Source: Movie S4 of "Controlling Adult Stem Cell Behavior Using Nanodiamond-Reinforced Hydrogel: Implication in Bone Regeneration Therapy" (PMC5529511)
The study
The authors mix nanodiamonds (NDs), used as a filler and as a carrier for the drug dexamethasone, into a gelatin methacrylamide hydrogel meant for bone repair with human adipose stem cells. Before building the scaffold they test whether NDs are toxic, in cultured stem cells and in zebrafish embryos.

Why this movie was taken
It is one of four heartbeat videos (Movies S1-S4) of zebrafish embryos from the different groups, after 48 hours of treatment. Embryos were placed in ND-containing embryo buffer 24 h post fertilization; the groups were untreated (negative control), NDs at 25 or 100 µg/mL, and camptothecin at 100 nM (positive control). Neither the caption nor the frames say which group this movie shows. Single-panel brightfield view of one embryo, with no fluorescent marker; the genotype is not given. Heartbeat was monitored on an EVOS imaging system. No clock or scale bar is printed, and the frame interval is not stated; many frames are repeats (about 476 distinct of 1901).

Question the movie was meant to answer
What are the heartbeat and appearance of an embryo in this treatment group, for comparison with the other groups?

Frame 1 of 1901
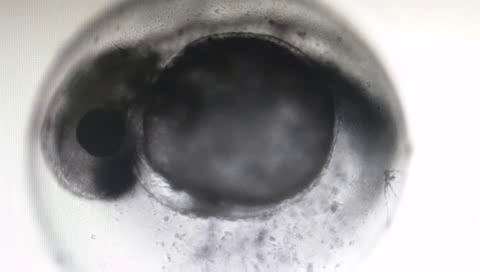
This is a living zebrafish embryo, nominally about 72 h old after 48 h of treatment, still enclosed in its chorion. The body curves around a large yolk, with the head at one end and the trunk and tail wrapping the other side. Between head and yolk, a clear space bounded by a thin membrane is probably the pericardial cavity, which houses the heart.

At this age the heart normally has a looped atrium and ventricle: pacemaker cells near the venous inflow start each beat, and blood returning over the yolk passes through the atrium, then the ventricle. Small embryos get enough oxygen by diffusion, so a weak heart can be scored while the animal lives. The test is whether treatment disturbs that beat or body form; camptothecin, the positive control, traps topoisomerase I and damages DNA in replicating cells.

The embryo has formed a head, a darkly pigmented, probable eye and an axis, and its yolk is intact. Its retained chorion and bulky yolk could mean slowed development, though hatching times vary. The pericardial space looks roomy, but without a control I can't call it oedema. Specks around the embryo could be debris or nanodiamond clumps, so they don't identify the group. One still cannot show a heartbeat.

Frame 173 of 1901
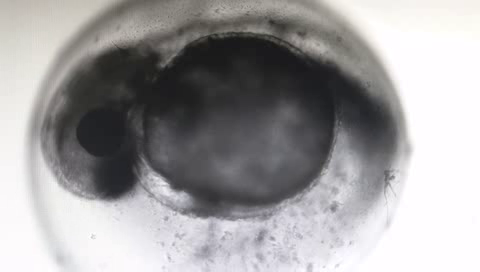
The embryo's heart is beating while its body rests. The bright tissue in the pocket between the second eye and the yolk reshapes in a repeating cycle, about seven times in this interval or once every 25 frames, while the head, yolk and trunk keep their places. The change stays in the place where the heart should lie and takes the same course each time, which neither exposure nor compression would produce. Pacemaker cells are therefore firing and heart muscle is shortening, so the embryo is alive.

The quiet body does not suggest toxicity by itself, because in zebrafish the spontaneous coiling of the first day fades soon afterwards, and older embryos rest between bouts of movement.

The dark, blurred mass beside the focused eye is probably the second eye, seen out of focus. If so, melanin fills the retinal pigment epithelium on both sides, a process that begins at around one day in normal embryos, so eye development has passed that stage.

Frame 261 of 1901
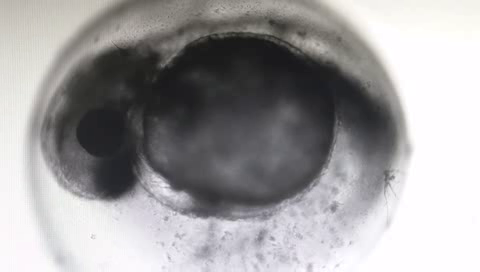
The heart keeps beating, with about three cycles in this interval, roughly one every 26 frames. The file's speed is not stated. If it plays at 25 to 30 frames per second, this is about one beat per second, near 60 to 70 a minute. Untreated embryos in another study averaged 106 beats a minute at 24 h and 171 at 72 h (PMC13262856), so a rate this low would mean a slow pacemaker even for a much younger embryo. Delay alone would not explain it; cooling, an anaesthetic (none is mentioned) or toxicity could.

The trunk muscles produce no visible twitch, and the eye, head outline and yolk margin hold their positions. The front of the head stays translucent with a smooth edge. Dying zebrafish tissue typically turns opaque as cells lose integrity and proteins coagulate, so this argues against widespread necrosis there, though the thick, dark upper head is hard to judge in transmitted light.

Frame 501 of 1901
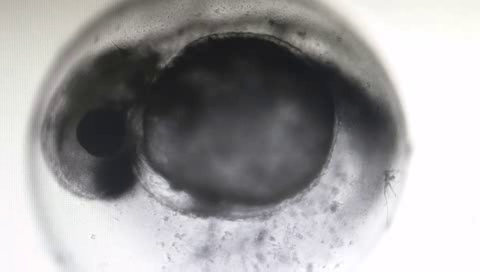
The heart beats on through this interval, about nine times, and its cycle can be followed. For part of each cycle the bright tissue between the second eye and yolk forms a smooth, rounded oval; it then switches quickly to a shape crossed by fine dark lines, and settles until the next beat. The quick switch probably marks a wall shortening or springing back, and the settled part a filling pause, but without a clear chamber outline I can't say which is systole.

The neighbouring tissue takes part. The narrow strip between the focused eye and yolk moves in the same rhythm, and the front of the yolk beside the pocket lightens and darkens with it. The heart, or blood passing through it, probably changes the light path there.

The head, eye and trunk do not turn or twitch. Rest, an anaesthetic (none is mentioned) or reduced neuromuscular activity could explain that, and these frames can't separate them.

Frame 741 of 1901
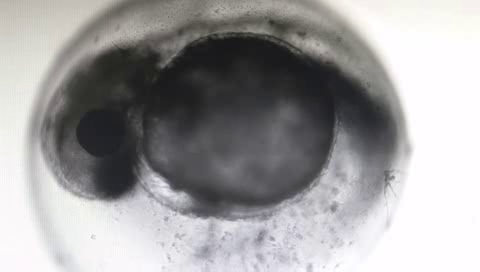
The heart beats steadily, about nine or ten times in this interval, close to one beat every 25 frames. The spacing varies little more than the gaps between usable views allow, and no beat is dropped, so the pacemaker is regular and each impulse still reaches the muscle. That speaks against a conduction block that skips beats in the moving tissue. A fixed block between atrium and ventricle can't be excluded, because I can't see the two chambers separately.

The movement belongs to the heart: the streaks between the second eye and yolk change shape every cycle, while the eye rim, head outline and nearby specks hold still.

The pericardial space does not visibly enlarge and the yolk margin keeps its shape, so there is no sign of fluid building up over this interval, though oedema usually develops over hours.

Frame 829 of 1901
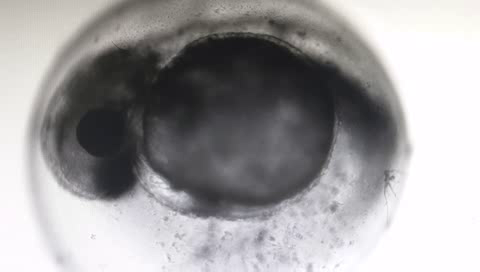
The heart beats three or four more times over this interval, and its motion is as strong as before. The tissue between the second eye and yolk passes from a smooth oval to finer lines and back in the same order each time, while the eye rim, brow and outer yolk margin hold still. A thin heart wall bends light differently as it shortens and relaxes, which fits this change.

The quiet trunk says little about the heart. The zebrafish heartbeat is myogenic: pacemaker cells in the heart start it without nerve input, so it continues here while the skeletal muscles rest. If the beat is indeed slow, the cause would probably lie in the pacemaker cells, their temperature or a chemical acting on them, rather than in the lack of body movement.

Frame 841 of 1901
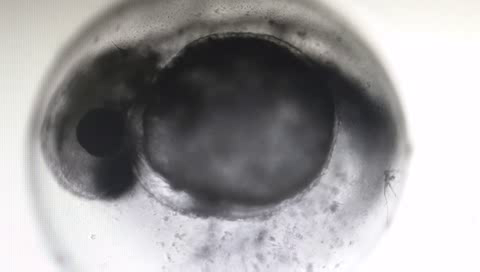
The heart goes through the active half of one beat in this short interval. The tissue between the second eye and yolk rounds into a smooth oval by frame 833, switches sharply to a lined shape by 837, and is easing back by 841. The fine detail there changes about three times as much as the detail in the front of the head, so this is tissue moving rather than a change in lighting.

The large change falls within about four frames and the settling takes longer, which is how a contraction and recoil followed by slower refilling would look. The lines run across a small pocket and their excursion is slight, so the chamber wall itself is not clearly outlined and I can't measure how much blood is moved. The eyes, head outline and trunk stay in place, and the body muscles remain at rest.

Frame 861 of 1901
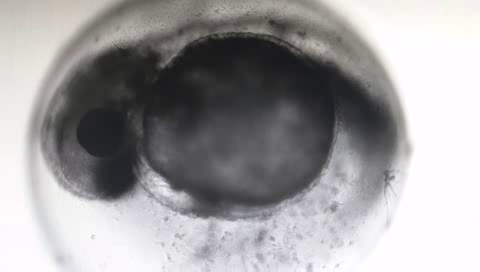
The heart finishes one beat and starts the next. The tissue between the second eye and yolk is still settling at frames 845 to 849 and changes least there, then rounds into a smooth oval at 853 to 857 and flips to the lined shape again at 861. The quiet stretch is probably the filling pause between beats. The strip between the focused eye and yolk moves at the same moment as the final flip, so the motion extends along the front of the yolk where the heart and its inflow normally lie.

About six usable views fall in each cycle, enough to see the order of events but too few to time the atrium against the ventricle. The front of the head flickers faintly in texture, well below the change in the heart pocket, and the embryo's muscles do not twitch.

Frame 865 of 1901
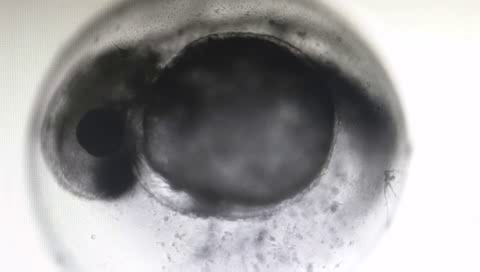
The heart is caught just after the quick phase of a beat. Over these four frames the dark lines crossing the tissue between the second eye and yolk shift and fade as the pocket begins to settle, while the eyes, front of the head, yolk margin and trunk keep their outlines. The overall tone also shifts slightly across tissue and empty fluid alike, which is exposure or compression, but the fine detail in the heart pocket changes more than twice as much as that in the head.

The interval holds about a sixth of this heart's cycle. It therefore shows one step of relaxation or recoil, not a whole beat, and says nothing new about rate or strength. The body muscles do not move.

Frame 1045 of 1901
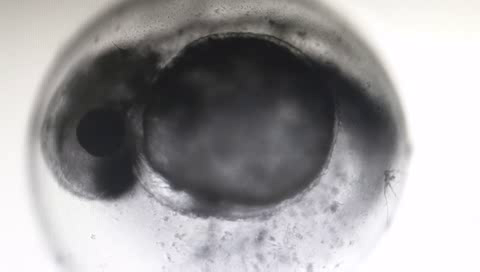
The heart beats about seven times in this interval, still once every 25 frames or so, with no pause and no fading of its motion. The streaks in the pocket end close to the quiet part of the cycle, which is why isolated views can look unchanged. The eyes, front of the head, yolk margin and trunk keep their positions, with no twitch.

A beat does not by itself show that blood is moving. In normal embryos of this age, red cells stream through the veins over the yolk toward the atrium. I can't resolve moving cells along the yolk margin here, but the dark yolk and soft image would hide them, so their absence from view doesn't show failed flow. The rhythmic lightening of the front of the yolk beside the heart fits fluid or wall moving there, without proving circulation.

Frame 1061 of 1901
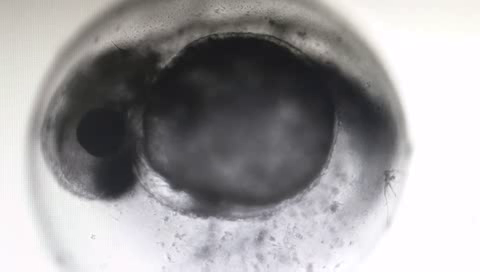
The heart waits between beats and then contracts. The tissue in the pocket hardly changes at frames 1045 to 1049, the quiet part of the cycle, then rounds toward a smooth oval at 1053 to 1057 and flips to its lined shape at 1061. The narrow strip between the focused eye and the yolk also stirs as the beat arrives, in step with the pocket, so it probably overlies part of the heart or its inflow.

The resting pause followed by a rapid change is the normal order for a heart that fills passively and then contracts. This stretch spans about two thirds of a cycle. The excursions are small and the chambers overlap in this view, so the strength of the beat can't be judged. The focused eye, front of the head, yolk margin and trunk keep their outlines, with no muscle twitch.

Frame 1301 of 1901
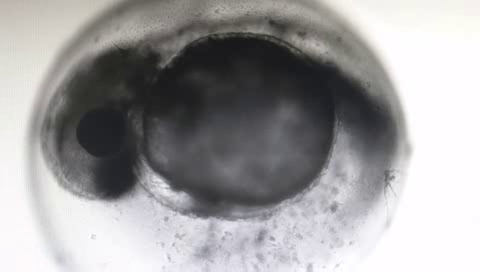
The heart beats nine or ten times here, once every 25 frames, and its lined and smooth states alternate as clearly as before while nearby specks stay put. The pacemaker therefore holds its pace, and the body muscles stay at rest.

Body proportions bear on the embryo's stage. The focused eye is only about a quarter as wide as the yolk, small for a nominal 72 h, when a normal eye is much larger relative to a shrinking yolk. With the retained chorion, this fits slowed growth, though tilt or focus could mislead. Retinal progenitors divide rapidly, so a block on replication such as camptothecin could plausibly shrink the eye, but general delay would too. Camptothecin given to 24 h embryos does activate p53 in zebrafish (PMC11166285), at a higher dose than here. The eye alone does not identify the group.

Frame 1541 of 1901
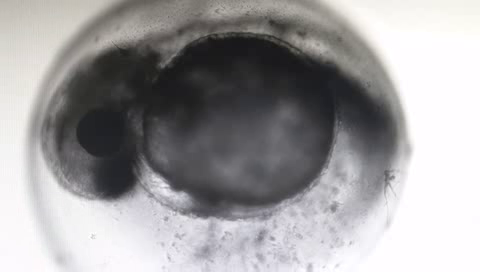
The heart beats about ten times in this interval, at its steady pace of one beat every 24 to 25 frames, and the motion in the pocket stays far larger than the flicker over the front of the head. Views taken at wide spacing can catch the cycle at similar phases and make a beating heart look still, but the closer views show every beat. A sustained rhythm means the heart muscle still has energy and working calcium cycling, so any toxic effect has not stopped contraction.

The rest of the embryo does not move: the eyes, front of the head, yolk margin and trunk hold their outlines, and no muscle visibly twitches. The front of the head remains translucent and the yolk edge sharp, so there is still no sign of spreading tissue breakdown. The pericardial space does not visibly swell, though this interval is too short to judge oedema.

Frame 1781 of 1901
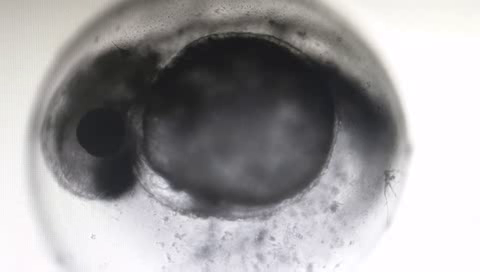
The heart beats about nine more times, once every 25 to 26 frames, with no missed beat and no loss of motion. The streaks in the pocket change much more than the texture over the front of the head. Elsewhere both eyes, the front of the head, the yolk margin and the trunk stay in place, and no muscle visibly twitches.

The posture offers a little more on stage. The head still curls down against the yolk, whereas in normal zebrafish it lifts and straightens during the second and third days. This adds to the small eye and retained chorion as a possible sign of slowed growth, although confinement in the chorion or tilt could exaggerate the bend, and it does not identify the group.

The beating tissue fills the part of the clear space next to the head, which supports calling that part the pericardial region. The thin membrane continues beneath the yolk, so the rest may be fluid under the yolk-sac covering.

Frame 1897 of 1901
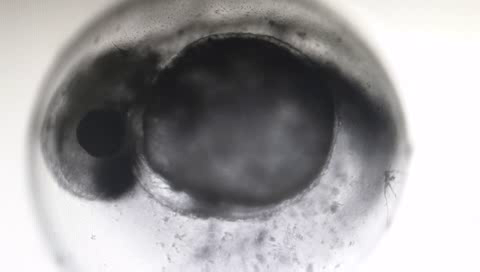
The heart beats four or five times over this interval, about once every 26 frames, and stays regular to its end. The strip between the focused eye and yolk moves with it. The eyes, front of the head, yolk margin and trunk keep their outlines, with no twitch, although the image tone shifts everywhere at the very end.

The translucent front of the head does not vouch for all of the tissue, because the upper head and yolk are dark and could hide local damage. In zebrafish, DNA damage can kill dividing neural progenitors through p53, and dying brain tissue looks opaque. Thickness, pigment or exposure could also darken these regions, and the darkness does not deepen here.

The small eye, curled head and retained chorion fit delayed growth better than they identify a treatment. Judging toxicity also needs the control embryos, against which both the form and the slow-looking beat can be set.

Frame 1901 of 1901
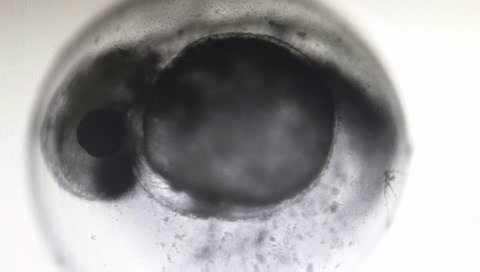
The heart is in the quiet part of its cycle over these last four frames. The streaks in the pocket barely change, as in the pauses between earlier beats, and the previous beat has just finished. The interval is about a sixth of this heart's cycle, so the stillness is a pause and not arrest. The focused eye, front of the head, yolk margin and trunk also keep their outlines.

The yolk's sharp edge shows only that its outer layer holds. Zebrafish yolk is normally fairly translucent, and this one is dark and cloudy. Thickness or exposure could explain that, as could disturbed yolk, and it stays much the same throughout. The movie therefore ends with an embryo that is alive, with a regular and probably slow heartbeat, form suggesting delayed growth, and its treatment group unstated.

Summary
A zebrafish embryo of this age normally drives blood with a two-chambered heart: pacemaker cells start each beat, the atrium receives blood returning over the yolk, and the ventricle pumps it on. Because small embryos get oxygen largely by diffusion, they can survive with a weak heart.

This embryo, nominally about 72 h old, stays in its chorion with its head curled against a bulky yolk, and its heart beats throughout. From frame 1 to the end, the tissue in the pocket between the second eye and yolk rounds into a smooth oval, switches quickly to a lined shape and settles, about 75 times in all, once every 25 frames. The spacing is regular, no beat is dropped, and the motion does not fade. The strip beside the focused eye and the nearby front of the yolk follow the same rhythm. The body muscles never visibly twitch, and the embryo neither swells nor breaks down visibly.

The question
The movie answers for both heartbeat and appearance. The heartbeat is present and regular. Its absolute rate depends on the unstated file speed: at 25 to 30 frames per second it would be about 60 to 70 a minute, against 171 in untreated embryos at 72 h in another study (PMC13262856). In Movie S1 of the same set, the heart beats about once every eight frames. If both files run at the same speed, this heart is about three times slower. Atrium and ventricle can't be told apart, so pumping strength and circulation are not shown.

For appearance, the embryo has a formed axis, pigmented eyes and a sharply bounded yolk, but its small eye, curled head and retained chorion suggest delayed growth. The embryos in Movies S1 to S3 are all out of the chorion. The group is not stated. Movie S1 looks nearly free of particles and S3 is crowded with them, so the movies may follow the listed order of groups, which would make this the camptothecin control. That is a guess.

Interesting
First, the beat is slow but regular. Normal embryos already average 106 a minute at 24 h (PMC13262856), so if the rate is near 60 to 70, developmental delay alone would not explain it; a slowed pacemaker, cooling or 2:1 block could. I am confident of the rhythm and moderately confident that it is slow. Timed high-speed imaging of both chambers at a controlled temperature would separate these.

Second, the eye is dark but only about a quarter as wide as the yolk, whereas in Movie S1 it is more than half as wide. Pigment cells may have matured while retinal growth lagged, through general delay or loss of dividing progenitors. I am moderately confident the eye is small, but not of the cause. Measuring eyes in a fixed side view, and labelling division and cell death, would test this.

Third, the heart works while the body stays still. Rest, anaesthesia or weak neuromuscular function could each explain that, since the heartbeat needs no nerve input. I am confident there was no large movement, but not of its meaning. Touch tests after dechorionation would show whether the muscles respond.

